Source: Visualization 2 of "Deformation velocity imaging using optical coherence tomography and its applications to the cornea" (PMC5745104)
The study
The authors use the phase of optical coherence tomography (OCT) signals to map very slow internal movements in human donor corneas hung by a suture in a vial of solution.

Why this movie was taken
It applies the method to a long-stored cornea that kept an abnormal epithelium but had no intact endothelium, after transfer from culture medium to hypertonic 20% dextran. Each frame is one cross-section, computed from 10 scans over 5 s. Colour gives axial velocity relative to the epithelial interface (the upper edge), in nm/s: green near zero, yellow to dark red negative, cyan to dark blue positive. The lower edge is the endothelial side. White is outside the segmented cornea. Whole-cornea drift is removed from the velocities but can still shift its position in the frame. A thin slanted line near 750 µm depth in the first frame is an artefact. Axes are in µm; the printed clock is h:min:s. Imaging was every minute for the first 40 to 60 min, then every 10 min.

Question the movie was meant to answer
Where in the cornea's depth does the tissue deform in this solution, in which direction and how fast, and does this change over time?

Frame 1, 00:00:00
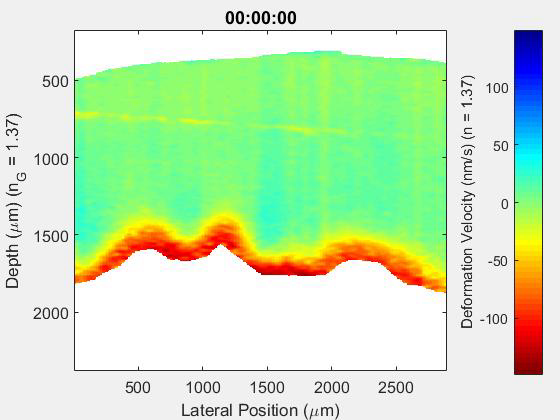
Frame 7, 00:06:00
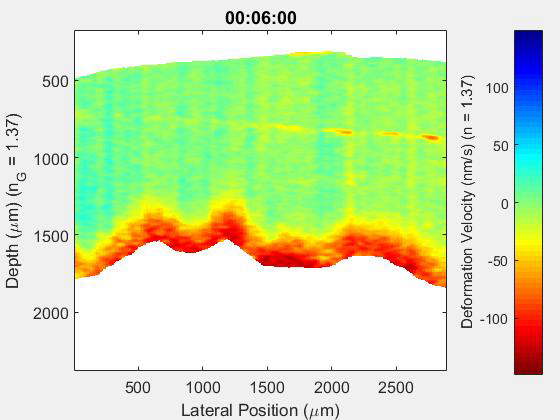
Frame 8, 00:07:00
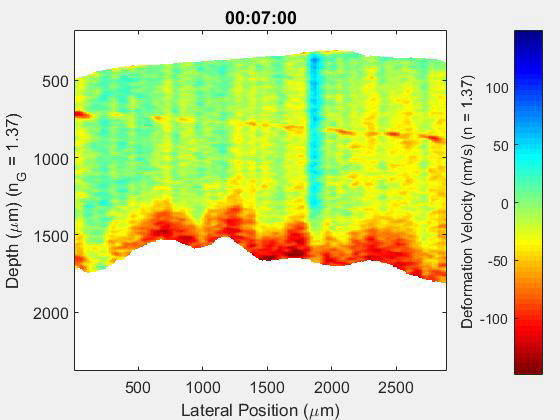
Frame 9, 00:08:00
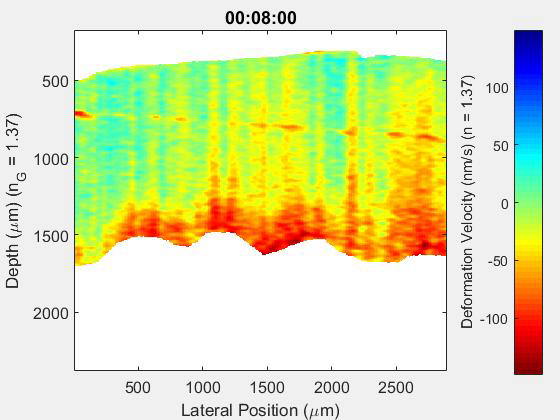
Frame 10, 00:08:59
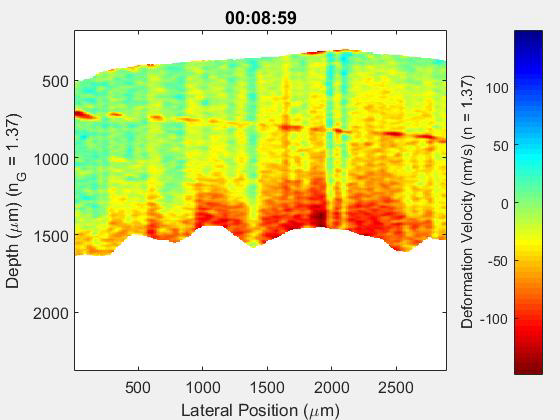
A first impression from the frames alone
The compression front advances at a nearly steady or even rising pace instead of slowing as simple diffusion would. Seen: the straining layer was about 200-250 µm deep at the start, roughly 260-390 at 13 min, 450-490 at 32 min and 550-670 at 45 min, while central surface speed only eased from about 90-100 to about 70 nm/s. Established: linear poroelastic drainage from a suddenly applied pull should deepen roughly with the square root of time, with surface speed falling as depth grows. Using mid-values, depth squared grows by about 0.05 mm² in the first 13 min but about 0.15 mm² between 32 and 45 min, so the front outruns that law. The rear is compacting, so the front in material coordinates has gone further still. Inference: the swollen stroma may behave nonlinearly, with softer or more permeable lamellae toward the middle, or the pull may build up gradually through an external unstirred dextran layer. A lower detection threshold in the later, cleaner maps could mimic part of it.

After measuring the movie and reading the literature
Corneal drying front deepens steadily, speed-up unproven
In one swollen donor cornea losing water through its back surface, the shrinking layer deepens steadily for 48 minutes on both sides measured, but its late speed-up appears by only one of two ways of measuring depth and is not kept up in the next two maps, so a departure from ordinary diffusion is not established.

When this waterlogged donor cornea is placed in dextran, water leaves through the bare posterior face and a compacting layer grows toward the epithelium. The first reader said its edge moves at a steady or rising pace where simple diffusion should slow it. There is one cornea, measured on two flanks; no second velocity movie exists.

The tests that went against the claim come first. A fixed strain-rate threshold, the check the reader asked for, shows no late rise on either flank, though it is noisy. The next two maps, at 51:40 and 1:01:41, put the edge back at about 500-560 µm after 614-640 at 48 min on both flanks. A linear, square-root model fits depth over 0-41 min as well as a nonlinear one, with 26 against 27 µm error on the left and 31 against 32 on the right. Over 0-62 min, with the paper's 7 min offset, the exponent is 0.50 and 0.55. Between 6 and 13 min the specimen shifts or changes shape and speckle contrast drops, so early and late stretches may not be the same tissue.

What holds: the reader's depths are right (226/207 µm at the start, 424/462 at 32 min, 530/595 near 45 min). In one-minute maps at a 25%-of-surface threshold, depth squared grows faster at 28-41 than at 13-28 min on both flanks, and moderate added noise leaves this. At a fixed 20 nm/s it is clear only on the left. Measured as the gap still undeformed under the epithelium, the front closes at 26, 22 and 18 µm/min on the right, and 24, 11 and 17 on the left.

The cause is untested. The paper's kind of model, with exponential swelling pressure and a resistive posterior surface, gives a gently slowing front (21, 16.5, 14 µm/min) and fits surface speed slightly better, without special middle lamellae. But I halved two published constants by hand, did not reproduce their fit, and it overshoots after 50 min. Slow dextran loading helps the right flank's surface speed and harms the left's. Segmented thickness also falls faster than the velocities imply, unexplained.

The paper states that the front moves inward and plots it at 0, 35 and 92 min with a model, but gives no rate law. Near-constant fronts from strongly concentration-dependent diffusivity are known in polymers. What is left is a per-minute depth curve that does not settle between square-root and slightly faster advance.

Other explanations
1. Plain linear (square-root) drainage plus specimen shift and late-map artefact (about 0.35). FOR: equal depth fit, overall exponent 0.50-0.55, better at 51-62 min; shift and contrast loss at 6-13 min; step bands at 43-48 min gone by 51:40. AGAINST: depth already rises smoothly at 28-41 min on 2 of 2 flanks; late speckle contrast is only slightly low (16.2 v 17.8); linear models fit surface speed worse, and one with permeability set by hand slows its tissue-referenced front too much (18, 10.5, 7). 
2. Lower noise in late maps (0.1). Mostly rejected: fixed thresholds on medians and 1x added noise leave the 25%-threshold rise; 2x blurs it, especially on R. 
3. Gradual loading through unstirred dextran (0.2 as contributor). FOR: a 60 min ramp in the nonlinear model fits R's surface speed best (rms 11 v 30 nm/s) and gives slopes 3.6, 7.0, 8.7. AGAINST: fits depth worse (51/43 µm) and L's speed worse (20 v 8); in linear tissue a ramp gives no late rise. 
4. Softer or more permeable middle lamellae (0.1): not excluded, not tested, not separable in one cornea. 
5. Faulty posterior reference: thickness falls faster than velocities imply (L 158, 137, 80, 80 v 103, 78, 65, 58 nm/s; R 168, 189, 160, 128 v 87, 112, 89, 97). Segmentation loss, oblique motion or velocity scale; unresolved.

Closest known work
Nearest: PMC5745104 (source, opened in full): same cornea and data, front described and modelled at three times. Left as new: only the per-minute depth curve and its exponent. 
PMC5312762 (Peterlin 1977; passages opened): constant-speed fronts from the ordinary diffusion equation when diffusivity rises rapidly with concentration; same principle, but penetrant entering glassy polymer, and it says desorption is purely Fickian. 
PMC11258322 (passages opened): OCT time-depth strain in porcine corneas in dextran media, every minute for 45 min; no front law in the passages read, weaker dextran, anterior exposure. 
PMC8838169 (passages opened): OCT osmotic strain in cartilage, cites the source; no front-speed law in the passages read. 
PMC10004177 (passages opened): diffusion strain in gels and cartilage with Fick-based coefficients. 
Li et al. (the source's ref. 31) was not opened. Eight searches in all gave nothing closer by title or opening.

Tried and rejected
A first colour lookup (matplotlib jet) was off by up to ~14 nm/s and was replaced. Published Table 1 values, or hydration read as wet/dry, gave far too fast outflow (276 and 636 nm/s at clock 0). Strain-rate thresholds were too noisy for a firm law. Speckle-contrast loss as sole cause of the late advance was not supported. Baseline subtraction was rejected as the cause: raw and re-baselined depths nearly agree. Model fitting on depth alone could not choose between linear and nonlinear drainage (coarse grid, 150 runs, one starting thickness for both flanks). Central columns 1500-2350 µm were left out because of the folded reflection. Not possible here: stirred bath, known immersion time, a second cornea, strain-dependent permeability measured independently.

